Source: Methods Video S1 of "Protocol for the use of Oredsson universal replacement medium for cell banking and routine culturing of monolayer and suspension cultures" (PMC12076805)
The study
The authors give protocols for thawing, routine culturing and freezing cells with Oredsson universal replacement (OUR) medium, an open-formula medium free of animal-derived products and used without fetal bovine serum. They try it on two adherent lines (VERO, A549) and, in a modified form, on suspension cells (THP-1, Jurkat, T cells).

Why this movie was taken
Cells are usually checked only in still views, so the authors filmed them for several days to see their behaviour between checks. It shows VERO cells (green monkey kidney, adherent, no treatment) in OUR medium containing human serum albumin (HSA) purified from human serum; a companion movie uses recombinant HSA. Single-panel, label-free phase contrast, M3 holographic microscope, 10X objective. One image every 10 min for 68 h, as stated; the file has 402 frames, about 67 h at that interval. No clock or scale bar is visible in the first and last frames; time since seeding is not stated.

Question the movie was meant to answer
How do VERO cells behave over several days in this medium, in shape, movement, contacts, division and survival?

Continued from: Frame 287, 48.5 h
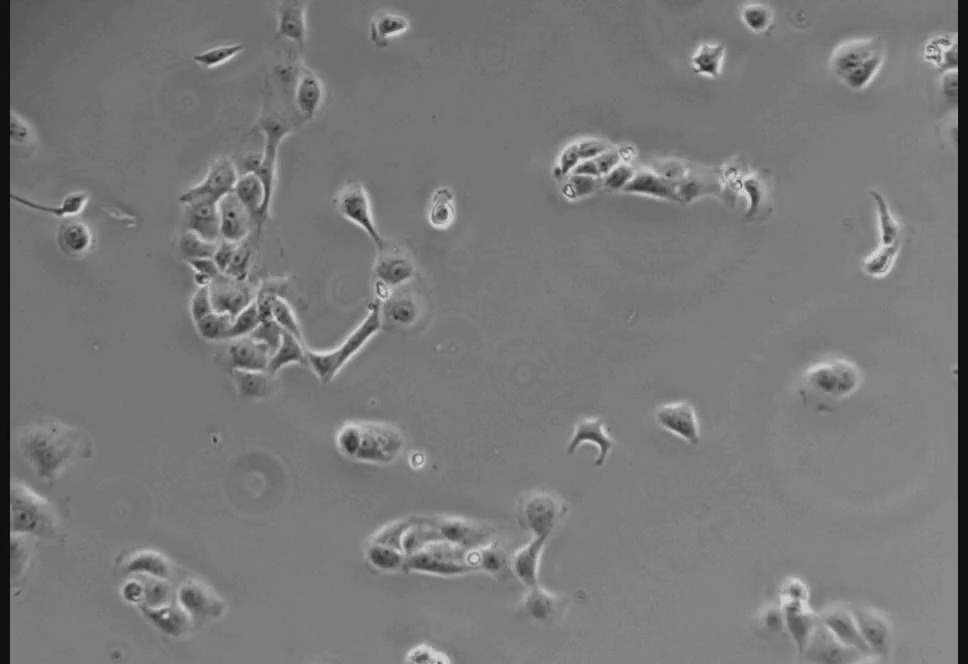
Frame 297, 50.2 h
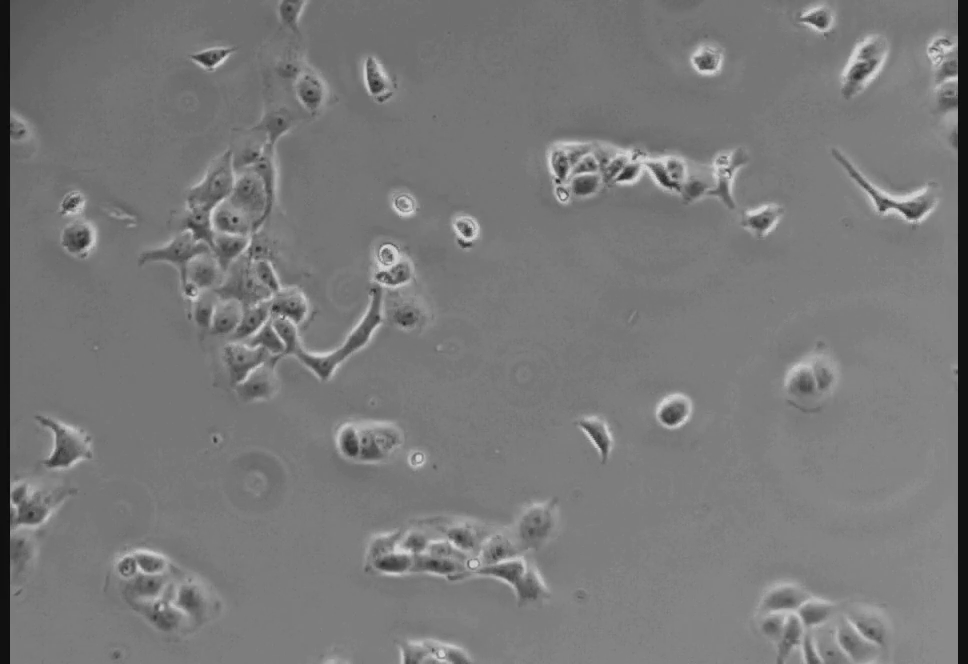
Two compact wanderers round up for division. The lone cell is spherical by about 48.8 h, becomes two spheres by 49.3 h, stretches into a dumbbell by 49.9 h and is two separate cells by 50.2 h. It had been stretched and spread until about 45.5 h, so some three hours of compaction did not block mitosis. Neither daughter has flattened yet.

The migrant above the central pair stretches its tail further until 49.9 h, then by 50.0 h is a tight bright sphere against the pair. Mitotic rounding explains this as well as failure of its front grips, since a rounding cell lets go of the substrate and is drawn in by any contact that still holds.

At the lower-right island, the bubbly cell resolves into two bodies by 48.7 h that flatten among their neighbours by 49.3 h, so that division succeeded.

Elsewhere, the strand at the left edge disappears, while the upper-right island's end cell breaks free by 49.7 h. By contrast, the lower pair is drawn against its neighbouring island. An oval cell near the centre could be entering mitosis or merely retracting.

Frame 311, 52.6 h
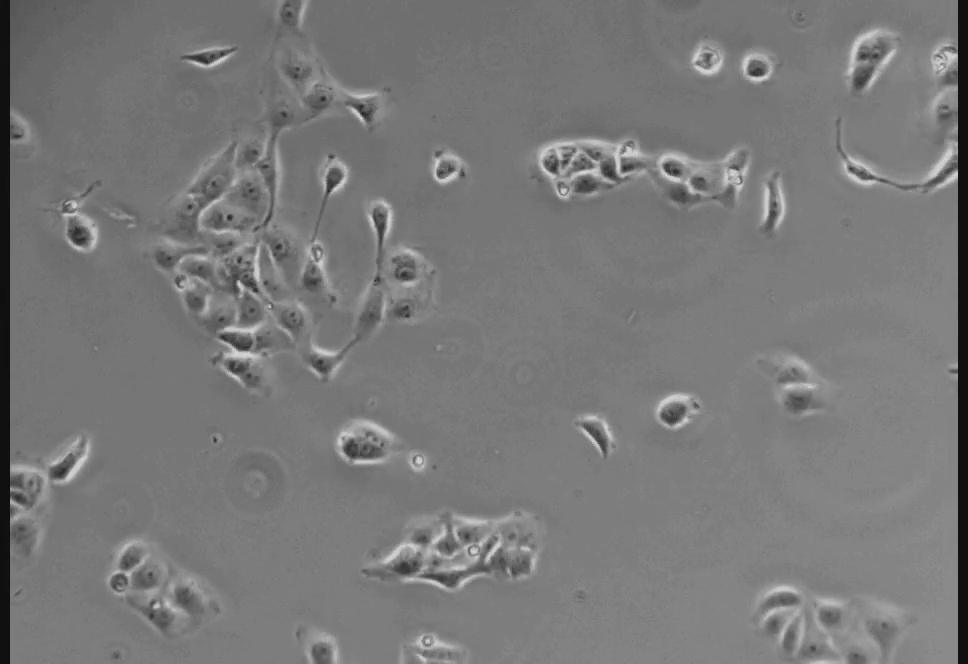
The newborn daughters go straight back to crawling, so division does not stall their motility. One reaches the central pair by about 51.0 h and spreads beside it by 51.4 h, so respreading takes little over an hour; the other stays round nearby. They touch at 51.7 h, then separate by 52.6 h, one tethered to the long cell and the other compact and alone.

The rounded migrant becomes an elongated, two-part body at 50.4 h, leaves the pair by 51.4 h, and by 52.4 h is two bodies on a thinning strand with the refractile body between them. The earlier sphere makes this a probable division. At the large island's lower edge, a cell draws in and brightens at 51.7 to 51.9 h and is replaced by two bodies by 52.1 h, another probable division.

At the left edge, the small body left from the arc-shaped cell, whose long strand has gone, turns shrunken and refractile by 52.4 h and is probably dying against its round neighbour. Above the daughters, a lone cell joins the large island by 52.2 h. The lower-centre island contracts, probably through actomyosin tension. The oval cell near the centre remains unsplit, favouring retraction over mitosis.

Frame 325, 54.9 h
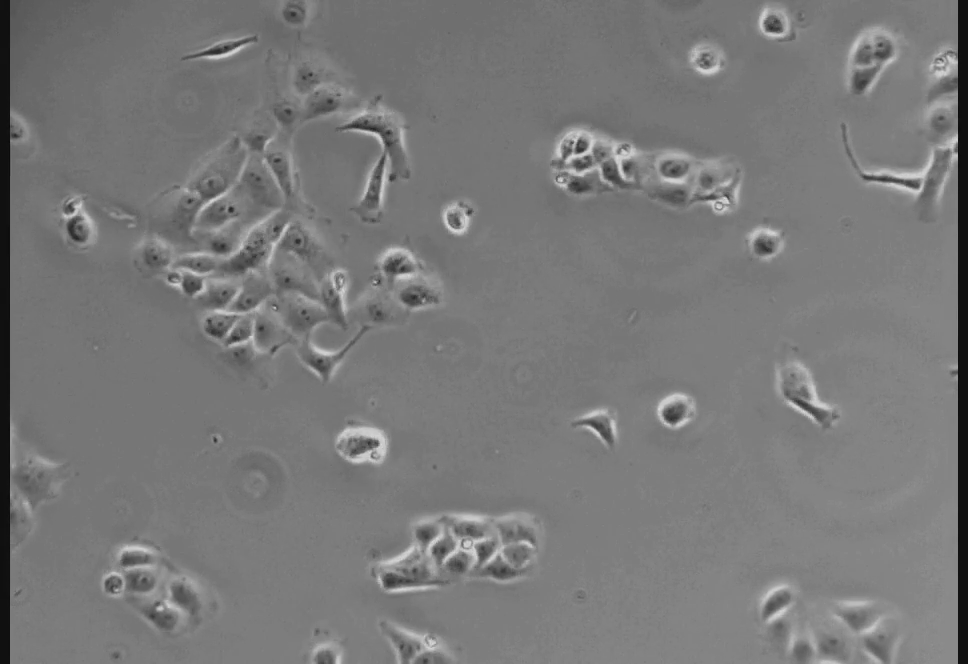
The cells are swapping partners again: the large island gains members by migration, while one cell divides in the right-hand pair. There the lower cell rounds and brightens at 53.9 to 54.1 h, is two dark bodies by 54.4 h, and both lengthen side by side by 54.6 h, so the pair is now a trio.

The strand joining the two-bodied migrant parts by 52.9 h. The lower body, carrying the refractile body, settles against the island by 53.4 h, while the upper one crawls to the island's upper arm and flattens along it by 54.1 h. Both behave as independent motile cells, as expected of completed division.

The daughter tethered to the long cell stretches on a thinning tail, releases it between 54.1 and 54.6 h and joins the same arm. Front traction probably overcame the rear contact. Its sister still wanders compactly, reversing direction, so the two inherit different adhesive states or meet different local contacts.

The central pair draws in and thickens, as does the lower-centre island, consistent with actomyosin contraction. The several-celled group below the large island also draws in and touches the loose refractile body beside it by 54.4 h. By contrast, a left-edge cell spreads broad and flat.

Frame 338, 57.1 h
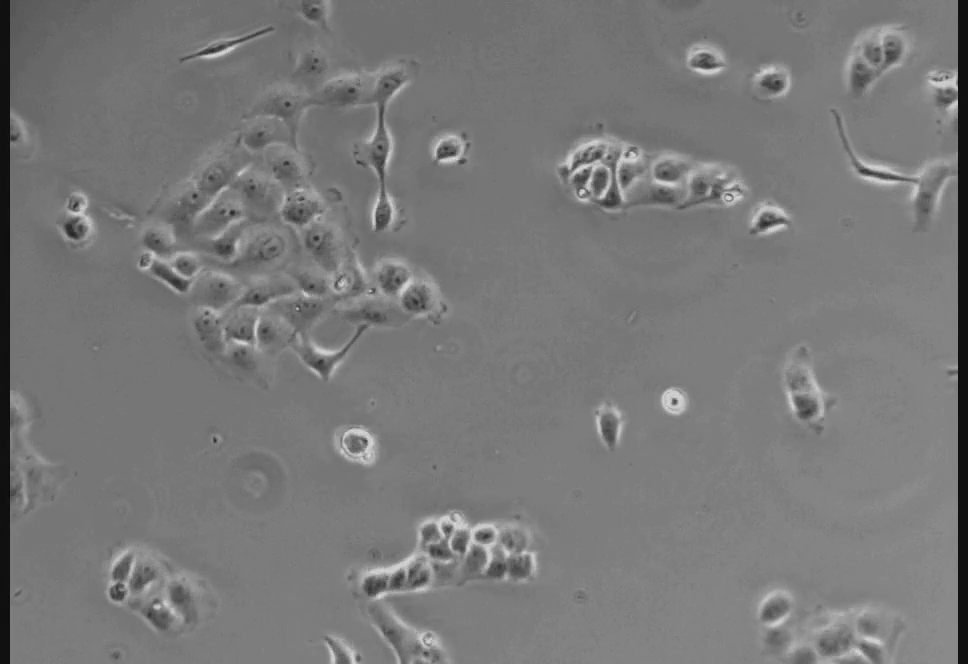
The large island is consolidating, while the cells beyond its edge remain in a tug-of-war, with no clear division. Its right-hand cells flatten and spread lamellae from 55.6 h. By 56.8 h they fill much of the gap beside the central pair, probably as protrusion plus cadherin contact outcompetes contraction. The refractile body rides along without being cleared.

The daughter's attachment to the upper arm proves temporary: it lets go by 55.3 h, briefly touches again at 55.6 h, separates, then reattaches by 56.5 h. As it pulls away, the two arm cells also draw apart, and by 57.1 h three cell bodies hang on thin strands, so some contacts now bear traction. Its sister still wanders compactly.

The group below the large island, which held at least three nuclei, pulls into one small, bright-edged mass by 57.1 h, so strong contraction or loss of substrate grip can make several cells look like one. The lower-centre island pushes out a long tip until 56.0 h, then shortens into a file of thick cells. At centre right, the compact round cell becomes a smaller, very bright sphere between 56.8 and 57.1 h. Mitotic rounding, detachment or early death would all fit.

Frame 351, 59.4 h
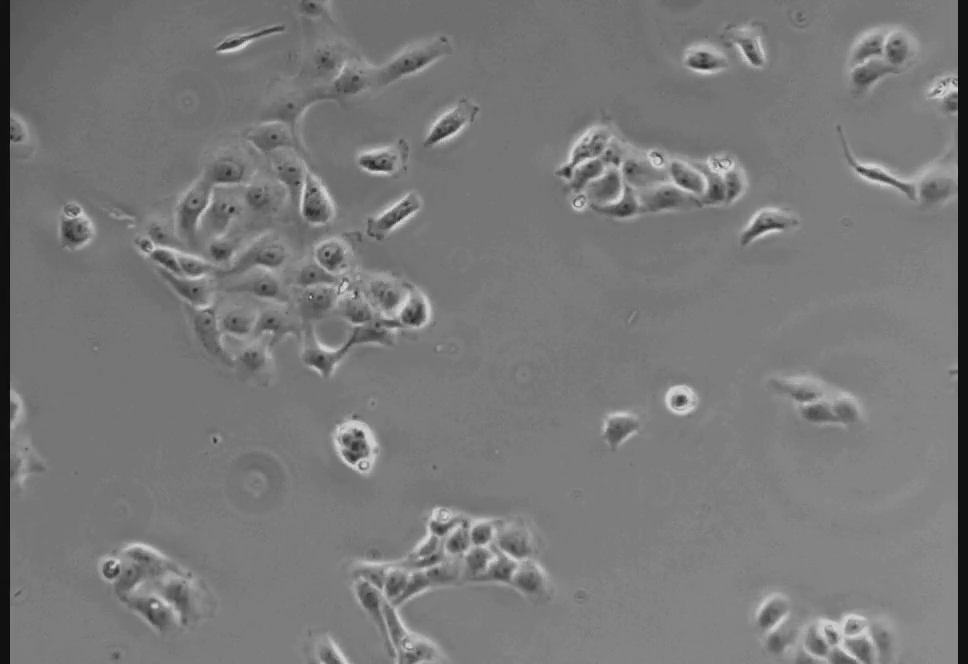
Traction now outweighs adhesion at the large island, partly reversing the consolidation I described. The strands of the upper-arm string fail by 57.5 h: the lowest cell rounds up, while the middle one recoils toward the arm. The wandering sister touches the freed cell at 57.8 h, and by 58.3 h all three are linked. They part again, and by 59.4 h crawl alone with fresh lamellae. The island's right edge also draws in, leaving a teardrop-shaped cell and wider gaps, probably through actomyosin contraction.

The sphere at centre right pinches into two clear lobes at 57.3 to 57.5 h, becomes a bright oval by 57.8 h, then is one round body by 58.0 to 58.3 h. A furrow that formed and regressed, failed cytokinesis, fits best; its weak hold may matter, since fibroblasts need adhesion to finish cytokinesis [PMC5058720].

The compact group below the large island loosens slightly, so its cells show again as several dark bodies. The lower-centre island loosens and joins the cells below. The right-hand trio spreads. In the lower-right island, single cells give way to narrow neighbours at 57.7 h and to two bright bodies at 59.4 h, probable divisions.

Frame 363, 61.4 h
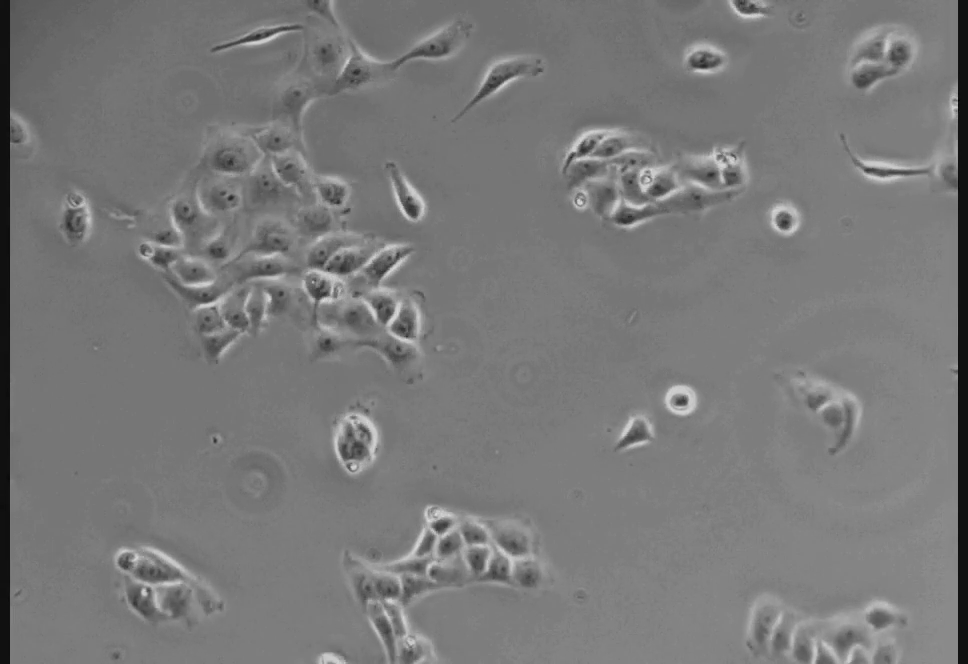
The large island regains ground by protrusion, recruitment and division. Its teardrop-shaped edge cell narrows to a bright spindle with a dark central band at 59.5 to 59.7 h, becomes two small bright bodies by 59.9 h, and both respread side by side by 60.7 h, a clear mitosis. It never became a full sphere, so a cell held by neighbours can divide while only partly rounded. A cell at the island's lower edge does the same, drawing into a bright bar at 59.9 h and splitting into two by 60.0 h.

One lone crawler tightens into a sphere by 60.4 h, stays round about 40 minutes, then joins the island as a single pointed cell by 61.4 h, so its rounding was reversible retraction. Below it, cells spread across the island's open gap by 61.4 h, probably by Rac-driven lamellae.

A cell below the upper-right island is a bright sphere from 60.2 h and remains unsplit; mitotic arrest or delay, retraction and detachment all fit. In the lower-right island, one of the two bodies seen at 59.4 h stays a bright sphere until about 60.9 h, then flattens, and the island becomes a broader file.

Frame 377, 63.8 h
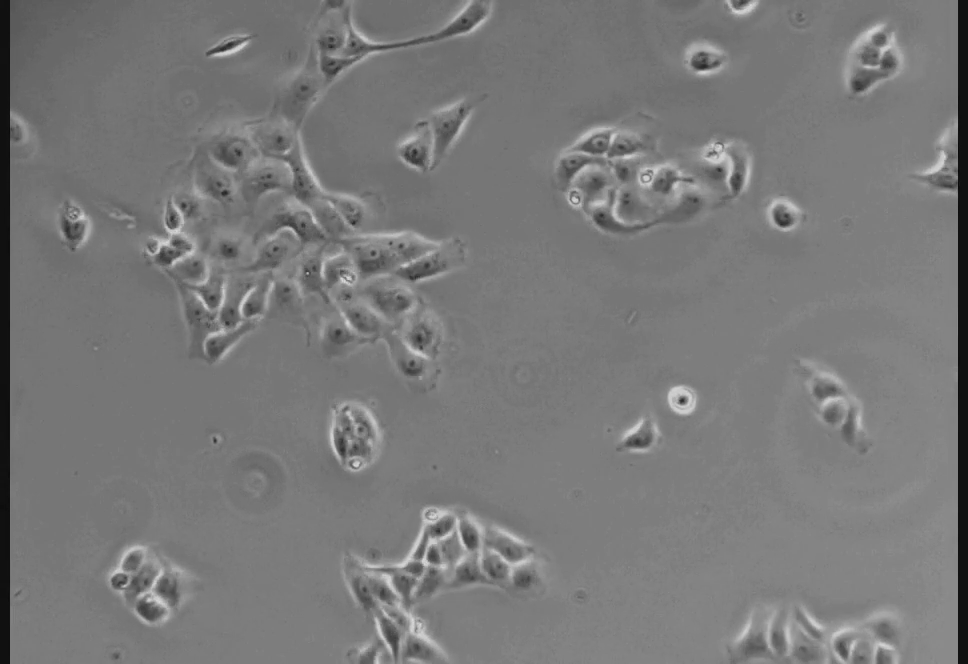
The large island is spreading at its right edge while cells in its arm and beyond it divide. Its thick right-hand cells flatten into long, thin neighbours with leading lamellae from 62.2 h, as protrusion outcompetes contraction. At the left edge, cells instead narrow and brighten by 63.8 h, probably through contraction.

In the upper arm, the cell at the base of the strand narrows and brightens at 61.7 to 62.1 h, is two bright bodies at 62.2 h and two angular neighbours by 62.6 h. Its outer contact thins to a thread meanwhile, and a strand is strong again by 63.4 h, so division loosens a contact without ending it.

In the upper-right cluster, a cell draws into a bright spindle with a dark central band at 62.4 to 62.6 h and is two by 62.7 h, a clear division. Two lone crawlers approach each other and touch by 63.8 h; the lower one compacts and then flattens on the way.

The bright sphere below the upper-right island dims and grows slightly pointed without splitting, favouring reversible retraction over ongoing mitotic arrest. The compact group below the large island spreads further, so separate nuclei show. The centre-right sphere stays unspread.

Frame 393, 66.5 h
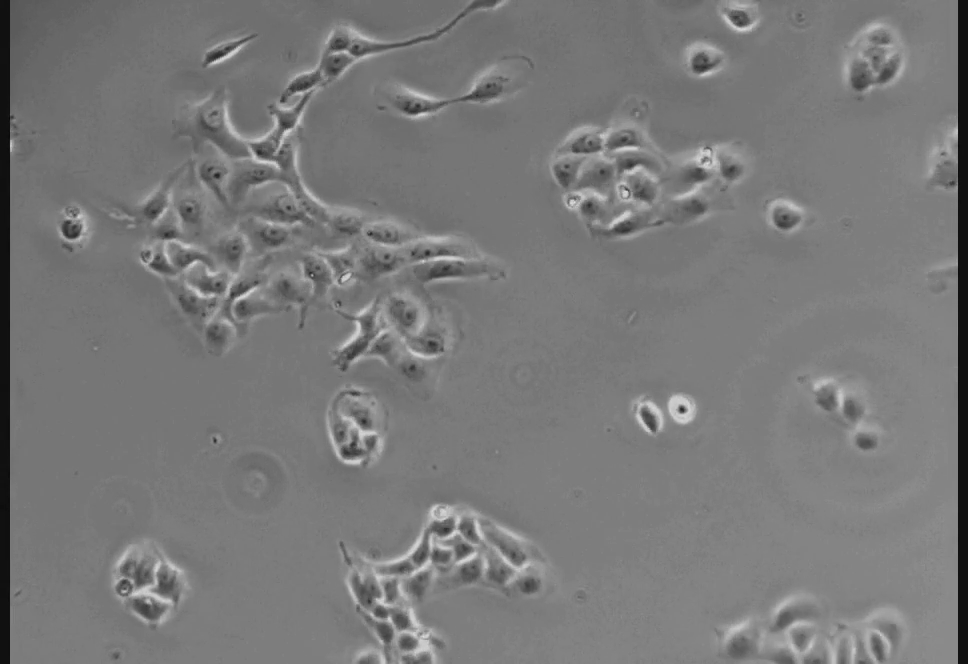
Division and outward traction reshape the large island even as its right edge advances, and it starts to split. At the base of the upper arm, an elongated edge cell shortens at 64.6 h and is two bodies by 64.8 h, which stretch again within half an hour; the base is then a narrow neck, and by 66.5 h its neighbours arch around open space, probably under actomyosin tension. At the lower right, a flat cell becomes a bright spindle at 64.9 to 65.1 h and two bodies at 65.3 h, then branched forms by 65.6 h, a probable second division. The strand from there to the main island is gone by 66.5 h, leaving that lobe nearly detached. Mitotic cells loosen their grip, so dividing at such points may help contacts fail.

The two lone crawlers stay in contact but turn apart, with the lower one fanning out a lamella on its far side from 65.1 h. This resembles contact inhibition of locomotion, in which contact redirects protrusion away from the neighbour.

The compact group below flattens into at least four distinct cells. The right-hand trio rounds and loosens. The centre-right sphere remains unspread. Cells therefore remain motile, but far from a monolayer.

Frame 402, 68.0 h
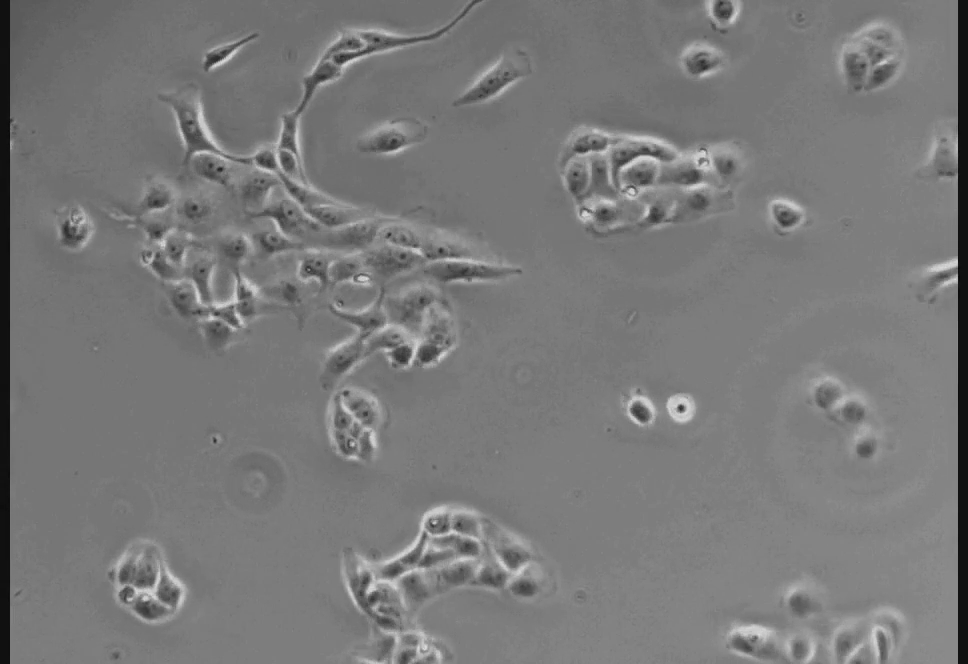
The cells are still dividing and rearranging contacts as filming ends. In the large island's lower-right lobe, a cell flat at 67.2 h thickens by 67.5 h, becomes a bright two-part body by 67.8 h and lies as two compact neighbours by 68.0 h, a probable division caught before respreading. A lower-right island cell that turns spherical at 67.5 h and elongates afterward is less certain. At the large island's lower left, a compact cell at 67.8 h gives way to narrow, branched bodies, so contraction remains as plausible as division.

The lone pair parts by 66.8 h. The lower cell draws in, then extends a new lamella by 67.8 h, while the upper becomes a spindle heading away, supporting contact inhibition of locomotion. The nearly detached lobe extends processes back toward the main island, so its separation was not final.

Other groups flatten, while the centre-right sphere stays unspread. In this medium, then, most cells sustain adhesion, motility and division, but spread unevenly, hold contacts loosely and remain far from confluent.

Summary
VERO cells grip the substrate, pull themselves along by protrusion and contraction, link through neighbour contacts, and round up to divide. Integrins, actomyosin and cadherins probably drive this but are not labelled. At 0.0 h about fifty cells sat as singles, pairs and small islands, many barely spread. They first crawled and rearranged, with the first clear division at 14.1 to 14.6 h. A burst of about eleven divisions followed between 21.9 and 28.1 h, and scattered divisions continued to the last frames.

Throughout, and most visibly from about 37 h, traction repeatedly made and broke contacts. A network linked by 42.7 h came apart by 46.3 h and had partly relinked by 48.5 h. The large island grew by recruitment and division, consolidating around 57.1 h, then was stretched and partly split by 68.0 h. Cell-covered area roughly doubled, from about 11 to 21 percent of the field, and cell number rose to roughly a hundred. Migration across the field edges means this is not a direct growth rate.

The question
The movie answers much of it. Shape is variable and reversible: flat, spindle, branched and compact cells coexist at 36.1, 48.5 and 68.0 h. Movement persists throughout. Contacts form readily but often fail under tension, as in the three-cell string at 57.1 h. Division is frequent, at least two dozen clear events, in isolated cells and in islands, and daughters respread and move within an hour or two. One compact cell pinched into two lobes at 57.3 to 57.5 h and became one body again, probably failed cytokinesis. Most cells appear to survive. A few shrank to lasting refractile bodies (12.4, 15.9 and 52.4 h), probably deaths, but no marker confirms this. The culture stays far from confluent. There is no serum control. The companion field with recombinant albumin starts at similar coverage and reaches about 43 percent by 71 h, but one field each, with unknown seeding history, cannot credit the difference to the albumin.

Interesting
1. Divisions were delayed, then clustered. None is clear before about 13 h, yet about eleven fall between 21.9 and 28.1 h. Recovery after seeding with partial synchrony, or chance in a small sample, could explain this; I am confident of the cluster, not of its cause. Test: record time since seeding, and film several fields with a cell-cycle reporter.

2. Cell–cell contacts repeatedly lost to traction, leaving long tethers and recoils (45.1 to 46.3 h, 57.1 to 57.5 h). Immature cadherin junctions, patchy substrate grip or high contractility could each explain this. An earlier defined medium from this work already adds fibronectin, collagen, laminin and vitronectin [PMC10313884], so a simple lack of attachment proteins is not assured. Test: E- and N-cadherin, vinculin and phospho-myosin staining, traction force microscopy, and mild ROCK inhibition.

3. A group with at least three nuclei at 45 to 53 h contracted into what looked like one round cell at 57.1 h, then reopened as several packed cells by 63 to 68 h. Reversible compaction is well supported; whether any cell divided inside it is not. Test: nuclear and membrane reporters with three-dimensional time-lapse imaging.

